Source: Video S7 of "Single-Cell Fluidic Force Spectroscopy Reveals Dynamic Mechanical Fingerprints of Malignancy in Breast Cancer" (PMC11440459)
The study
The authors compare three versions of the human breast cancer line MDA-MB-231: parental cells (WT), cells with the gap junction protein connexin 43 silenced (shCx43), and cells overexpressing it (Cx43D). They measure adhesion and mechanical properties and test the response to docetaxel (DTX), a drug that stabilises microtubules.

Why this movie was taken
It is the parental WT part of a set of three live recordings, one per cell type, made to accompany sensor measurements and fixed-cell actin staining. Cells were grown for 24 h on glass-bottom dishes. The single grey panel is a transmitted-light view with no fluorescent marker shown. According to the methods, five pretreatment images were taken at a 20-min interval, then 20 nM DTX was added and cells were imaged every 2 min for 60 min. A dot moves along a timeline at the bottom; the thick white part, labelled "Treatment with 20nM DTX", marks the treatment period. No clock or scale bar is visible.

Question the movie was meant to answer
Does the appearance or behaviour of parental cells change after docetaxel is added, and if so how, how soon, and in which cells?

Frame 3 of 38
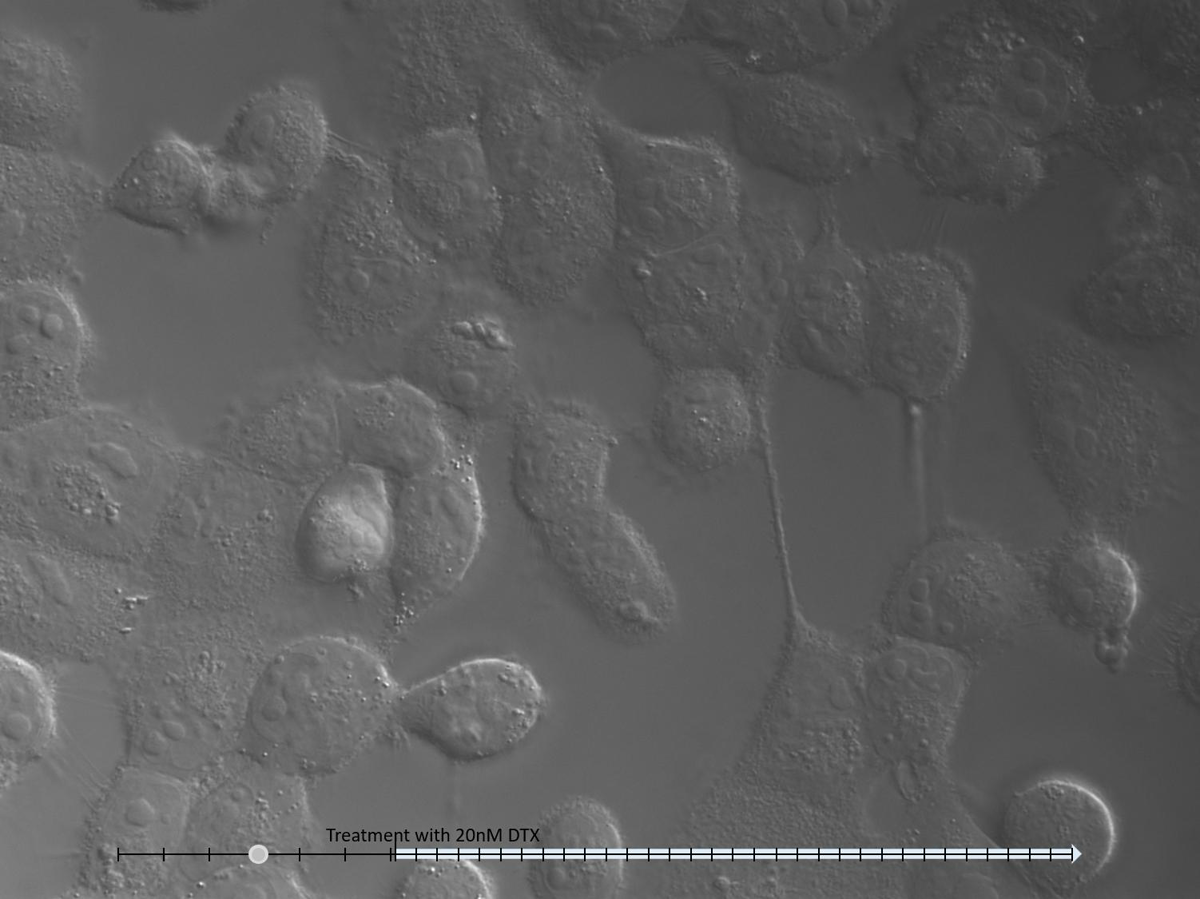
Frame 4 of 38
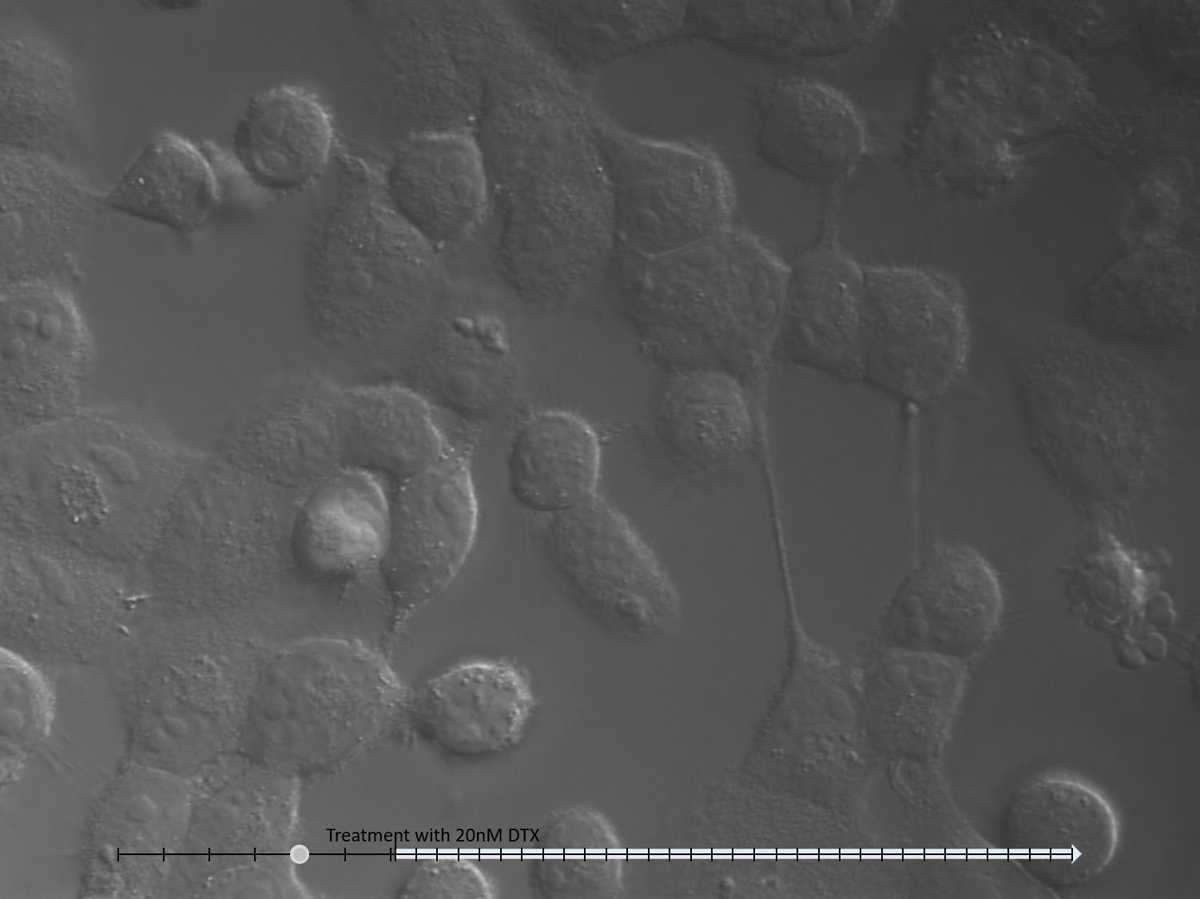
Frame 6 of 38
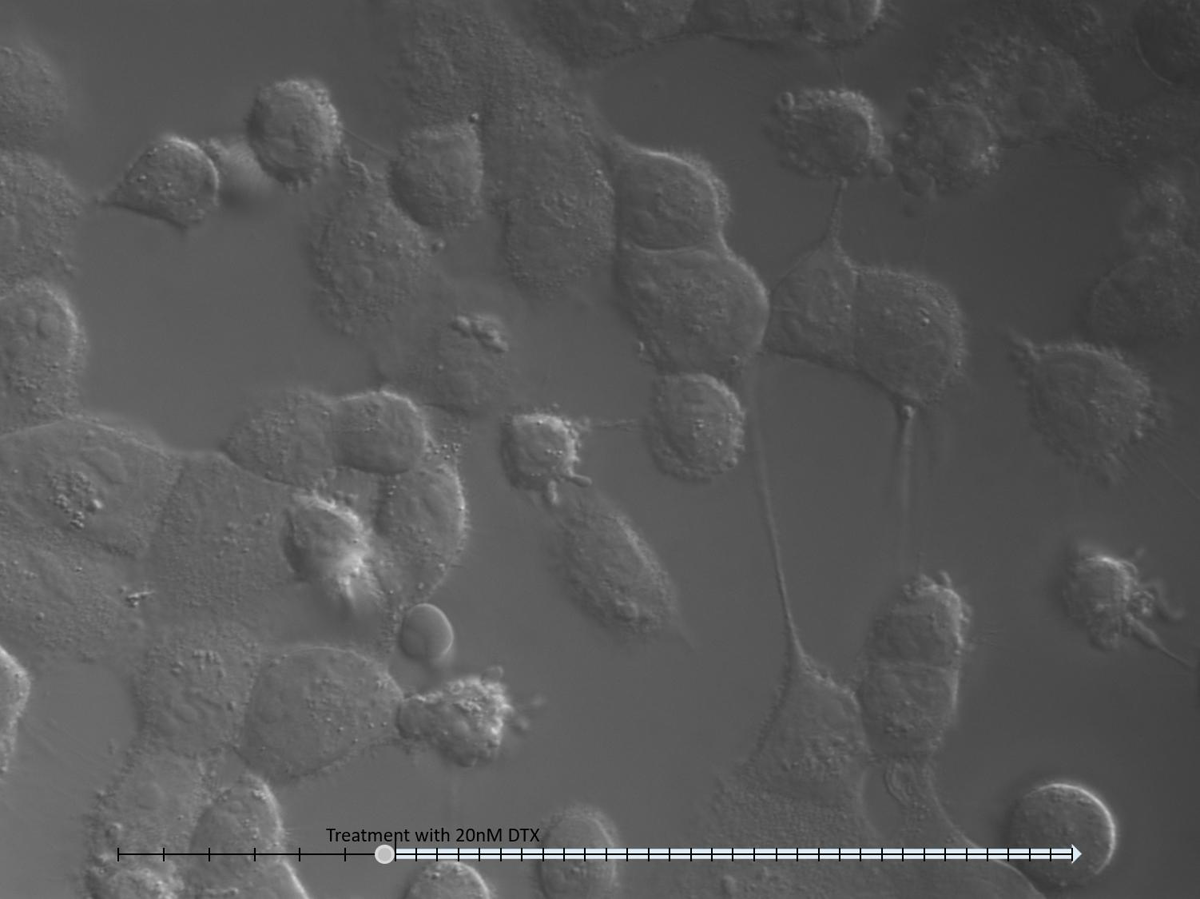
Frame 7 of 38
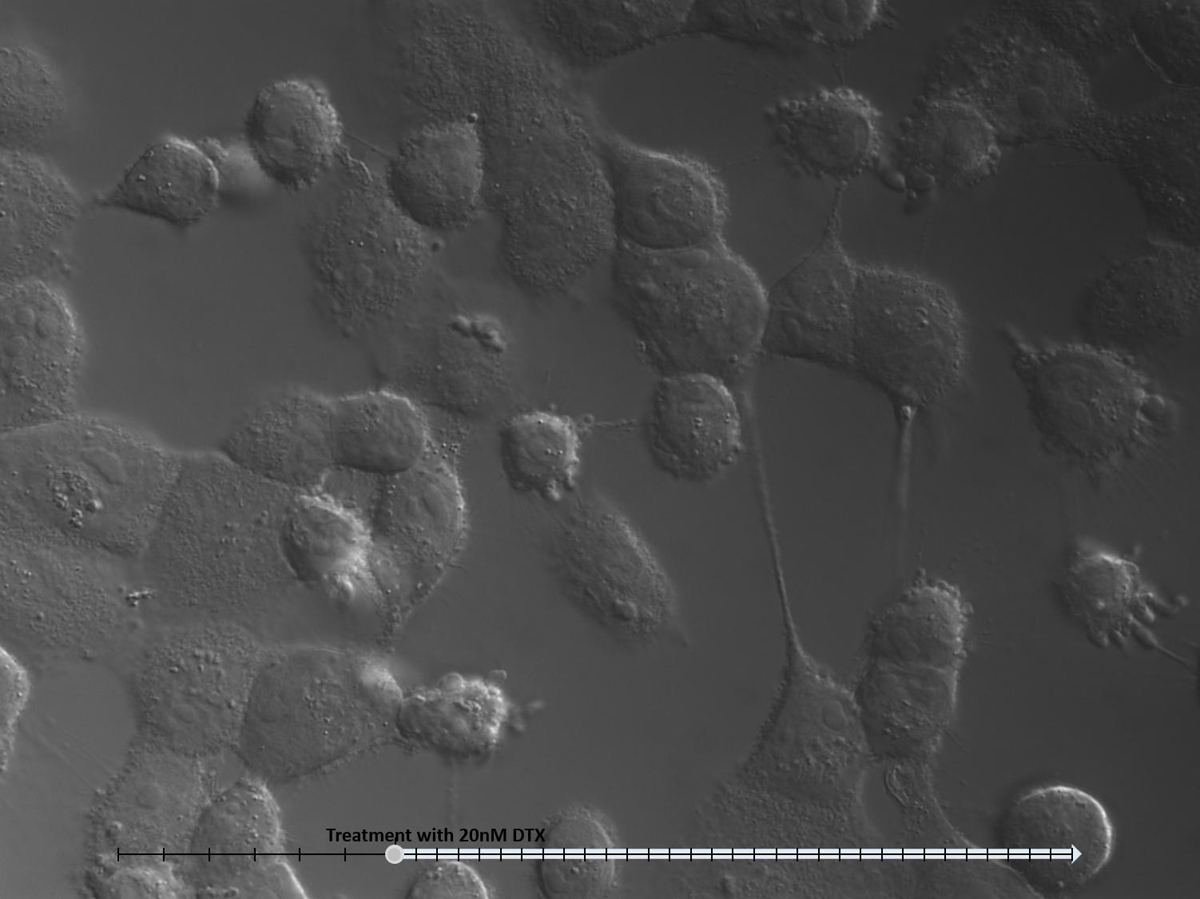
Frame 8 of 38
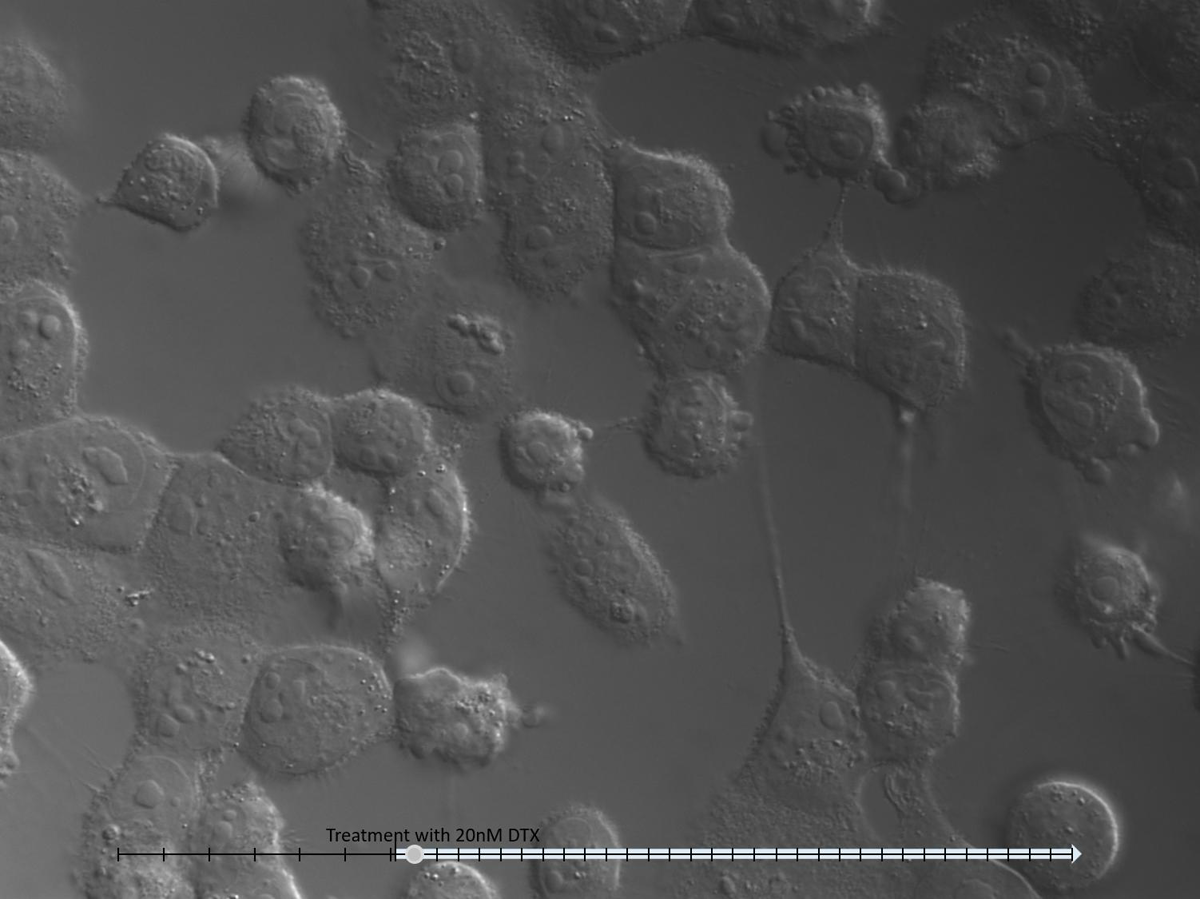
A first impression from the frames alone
One cell collapses into blebs, re-expands with a visible nucleus, then collapses again. Seen: it rounds and blebs at frames 3-6 before the drug. By frame 13 it is a smoother, pear-shaped body with a clear nucleus. It loses its upper tether around frames 32-34, becomes a smooth sphere, and erupts in large blebs by frame 36. Known: blebs are driven by cortical contraction and can be reversed in living cells. Inference: cells in this stressed culture may switch between two mechanical states, and severe blebbing is not a death readout. The second collapse closely follows tether loss, so anchorage may set the switch. One cell cannot prove this.

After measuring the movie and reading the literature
One cancer cell blebs, recovers, then blebs again
One untransfected cancer cell shrank and blistered before docetaxel was added, partly recovered for about 45 minutes while one corner kept blistering, then let go of its neighbour, rounded up and blistered again; the full cycle was measured in this one cell, and its cause was not tested.

The observation holds for one cell. At the right edge, a cell spread in frame 1 rounds at frame 2 and carries large blebs by 4-5, all before docetaxel, which the timeline puts at frame 7. It is the same cell throughout. Its area rises from about 10,700 px at frames 6-7 to about 13,000-14,500 for most of frames 12-31, and its upper edge advances 60 px. It loses its upper contact at 31-33, shrinks to 9,039 px at 34, and large blebs appear at 36-38.

Recovery was partial. A bleb cluster stayed at the lower-right pole through frames 10-35 while the upper pole was smooth, so the cell did not switch cleanly between two states; the nucleus was already visible at frame 8.

Could severe blebbing be survivable here? For this cell's first bout, yes in appearance. Of six bleb-rich cells followed by eye, three became clearly smoother, one partly, and two did not. One Cx43D cell also smoothed; none was seen in the shCx43 overview. The authors report 3-5% death. No death marker was imaged, and the second collapse runs off the end of the movie. Only the target was measured, so I claim the full cycle for one cell.

The anchorage switch is undecided and weak. Six onsets were checked: three came close to loss of a body contact, one was mixed, and two went against it, namely a cell that blebbed while broadly attached and one that separated at frame 5 but stayed smooth until about 30-33. The target itself blebbed at one pole while tethered, and a left fibre survived its second collapse. Before the drug the frames are 20 min apart, so order is resolved only for the target's second onset, where rounding and contact loss come together. Contraction may have broken the contact.

The first bout does not need docetaxel. Whether the drug helped the second cannot be told without a vehicle movie. The source describes WT rounding as a response at about 30 min; the passages and figures opened (Fig. 4; Fig. S5) do not show earlier rounding or recovery.

Non-lethal dynamic blebbing in this line, recovery after blebbing in stressed cells and more blebbing with disrupted adhesion are in print. What remains is a clear single-cell example, and a caution about reading fixed-time images.

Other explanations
1. Loss of contact sets off blebbing (anchorage switch), about 25% as a contributor. Six onsets checked by eye: 3 close in time to losing a body contact (target first bout, lower-right cell separates between frames 2 and 3; target second bout; cell near x 550, y 465, separates and blebs between 4 and 5); 1 mixed (upper neighbour separates about 4-6, blebs 6-7); 2 against (pair cell blebs from 12 while broadly attached; oval cell separates at 5 but stays smooth until about 30-33). Also against: the target kept strands to its upper neighbour at frame 4 and blebbed at its lower pole while tethered; the x 550 cell blebbed again at 26 with no contact change seen. Only the target's second onset has 2-min spacing, and rounding comes with or before contact loss, so contraction could break the contact.
2. First bout reversible, second the start of death, about 20%. For: -31% area, large blebs. Against: the first bout looked similar and reversed. No marker.
3. Docetaxel contributes to the second collapse, about 15-20%. For: timing after drug; authors describe WT rounding. Against: the first bout preceded the drug. No vehicle movie.
4. Reversal of apoptosis, about 3%; no caspase evidence.
5. Cell replacement or focus artefact, under 3%. Rivals 1-3 can overlap.

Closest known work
Nearest, opened: PMC9016622, dynamic blebbing of MDA-MB-231 by DIC; cells scored as blebbing or stopped, blebs sometimes on one part of the cell, no increased death after 5 h thrombin. Same line and behaviour; trigger differs and no contact loss is described in the passages read. PMC10329692 (opened): neuronal lines recover from shrinkage and blebbing after ethanol washout; differs in cell type and in removing the stressor. PMC9337749 (opened): review; disrupting focal adhesions increases blebbing. PMC10753850 (opened in part): blebs and survival of unanchored melanoma cells. PMC4328143 (not opened, abstract): reversible bleb state from raised contractility. PMC6391022 (not opened, abstract): blebs occur during spreading. LEFT AS NEW: only the one-cell sequence, with blebs appearing at the pole that had just lost its contact.

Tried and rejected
Texture segmentations leaked and were discarded; an Otsu version crashed. The fixed-threshold gradient version follows the target by overlay and supplied areas; its upper-neighbour contours are cropped at the top and unused. Solidity and opened-core fraction failed as bleb indices. Cell replacement, drift and splicing rejected. A tracked census of every rounded cell was not done. Fluid force movies were not opened: by caption they are a different assay.

